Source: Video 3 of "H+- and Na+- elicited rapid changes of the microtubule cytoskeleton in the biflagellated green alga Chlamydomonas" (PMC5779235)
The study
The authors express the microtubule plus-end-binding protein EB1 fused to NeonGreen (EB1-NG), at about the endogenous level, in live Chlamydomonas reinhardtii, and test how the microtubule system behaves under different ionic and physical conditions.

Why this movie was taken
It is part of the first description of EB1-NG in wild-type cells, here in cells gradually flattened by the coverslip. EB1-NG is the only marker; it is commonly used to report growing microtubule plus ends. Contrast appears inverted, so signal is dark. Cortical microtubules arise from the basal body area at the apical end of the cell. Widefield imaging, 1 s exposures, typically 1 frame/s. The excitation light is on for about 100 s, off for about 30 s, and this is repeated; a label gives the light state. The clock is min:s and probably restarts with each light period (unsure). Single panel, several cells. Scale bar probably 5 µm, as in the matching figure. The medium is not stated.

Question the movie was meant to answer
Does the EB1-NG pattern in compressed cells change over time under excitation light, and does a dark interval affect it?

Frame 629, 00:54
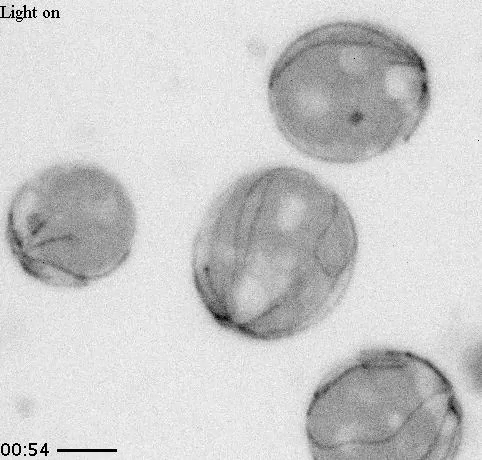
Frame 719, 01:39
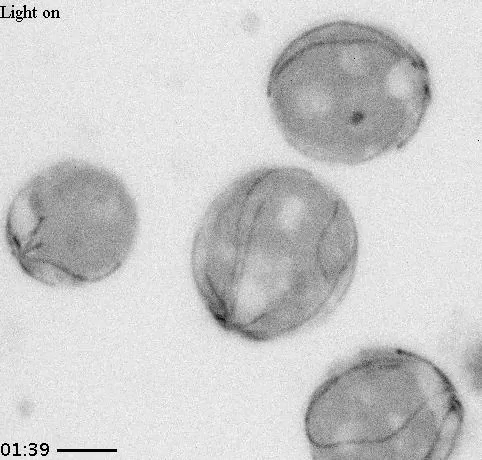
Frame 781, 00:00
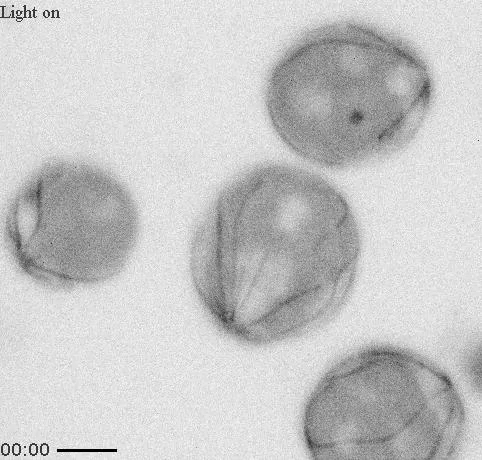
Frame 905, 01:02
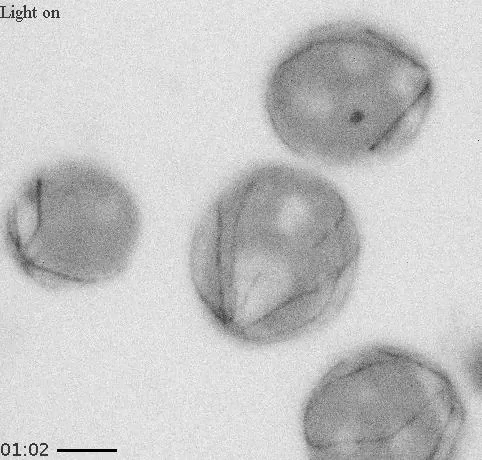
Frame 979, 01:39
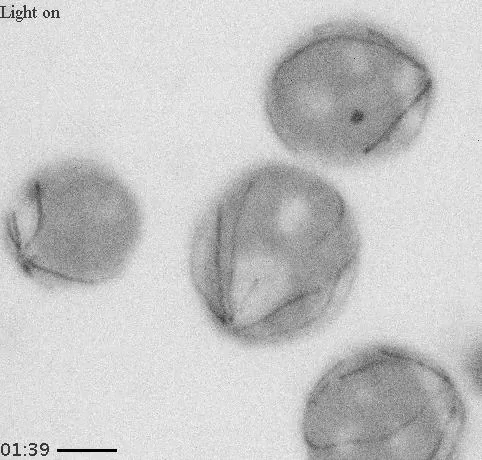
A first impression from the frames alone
The dark-interval rescue of EB1-NG comets works twice, then fails in every cell at once. Seen: after the first two dark intervals each apex regains a dense EB1-NG cluster and discrete tips (frames 261, 521). After the third (frame 781) all four cells stay side-labelled with sparse apices, and they do not recover by frame 979. Known: EB1 comets need growing ends with GTP-like caps. Inference: the shared failure suggests a threshold in a common variable, such as accumulated photodamage, flattening, depletion of energy or ionic reserve, or medium change, rather than random behaviour of single microtubules. It is striking because recovery one cycle earlier was at least as strong as the first.

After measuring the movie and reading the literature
Third dark rest fails to revive microtubule tips
In one field of flattened algal cells, two 30-second rests in the dark brought back the bright spots on growing microtubule ends, but after a third rest they did not come back in any of the four visible cells, and the spreading of the cells had stopped or slowed too; why is untested.

First, what cannot be tested: there is one field and one failure, no focus stack, and the dark frames are black placeholders. No opened movie repeats the light cycle. The cause is therefore untested.

In compressed Chlamydomonas cells, EB1-NG leaves microtubule tips under excitation light and returns after a short dark rest. The paper shows this twice. The movie has a third rest, and there the return fails in 4 of 4 visible cells. Scaled to each cell's own body signal, EB1-NG excess at the start of the four light periods is 324/383/790/56 (top), 223/124/609/44 (left), 440/598/1423/139 (centre) and 231/307/891/21 (bottom). Detected spots number 26, 26, 43, then 5. The second rest restored 4 of 4 cells, the first only 3 of 4.

Two recording changes coincide with the failure. All four cells are softer at frame 781, and the last clip has different display scaling. Frame 521 blurred to matching softness keeps about 7 to 30 times the excess seen at 781. The weaker frame 261 keeps more too, but only about twofold in the left cell, and an apical integral does not clearly separate it from 781 in the left and centre cells.

Other motion is reduced: image change over 20 s is lower in all 20 cell-windows of period 4 than in any of 60 earlier ones, though softer focus may contribute. Area gain, 3 to 11% per 100 s before, stops in three cells and falls to 1% in the fourth. The first reader did not report this; it makes light alone less certain as the cause.

Some measurements go against an arrest. Filaments late in period 3 were about as static as in period 4. One tip in the top cell still advances about 1 um/min, below the paper's 5.8 um/min average in TAP but no slower than the median of spots tracked earlier in this movie. The last successful recovery was the strongest, so no gradual weakening preceded the failure.

My reading is a shared decline with compression and light dose confounded (about 60%). A threshold, and which variable, is inference.

Figure 1f2 appears to show this same field and ends at frame 521; the text read does not mention the third rest. "Repeatable" is true for two rests. Lasting arrest after excess excitation light is known in bacteria (PMC7193368), so a late failure is a new case of a known kind. Deciding test: cycle number, dose and compression varied separately, with focus stacks when light returns.

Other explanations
1. Accumulated light damage or energy/ion failure alone (about 16%). For: comets are lost under light in periods 1-3. Against: no weakening up to frame 521; no dose control.
2. Mechanical limit, damage or drying alone (about 12%). For: area gain ends in 3 of 4 cells and slows in the fourth; pale cortical zones with filaments inside the edge at 781. Against: some pale zones are already present at 719; area is sensitive to focus; no compression control.
3. The third gap was not 30 s of darkness (light while refocusing, longer gap, or return lost before recording) (about 10%). For: dark frames are placeholders, focus changed and the last clip is scaled differently; filaments rearranged over the gap. Against: the movie marks it as a third light-off period of the same length; correlation over it (0.57-0.81) resembles the other gaps (0.47-0.70). The paper's 30 s scheme covers only the first two gaps.
4. Focus or display only (about 2%). For: edge softening in 4 of 4 cells; the apical integral cannot separate frame 261 from 781 in two cells. Against: matched blur of frames 521 and 261 leaves more excess than 781 in 4 of 4.

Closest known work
Nearest opened: PMC5779235 (source), same recording, two recoveries reported; left as new is only the unreported failed third recovery with the end of spreading. PMC7193368 (opened): bacterial growth shows a tolerated dose and then sharp, persistent arrest under violet/blue excitation; different organism and readout, no compression. PMC10561824 (opened at EB1 passages): cites the source for frozen EB1 growth at low pH and high calcium; no light cycles. PMC11567556 and PMC12738901 (not opened, openings only): phototoxicity in animal cells. Harris et al. 2016, the EB1-NG paper cited by the source, was not found by search and not opened. In 9 searches no paper with failed dark recovery of EB1 comets appeared.

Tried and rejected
Focus-only and contrast-only explanations (matched blur, ratios to body). First segmentation merged cells at 781; replaced by seeded watershed. Ranking recoveries by peak brightness (clipped). Reading body brightness as bleaching or EB1 redistribution (clip scaling differs). Automatic spot speeds as growth rates (dominated by nearly static blobs). Two of three kymographs were uninformative. Rejected claims: that no microtubule grows in period 4; that every apex recovered after the first dark interval; that static filaments are unique to period 4.

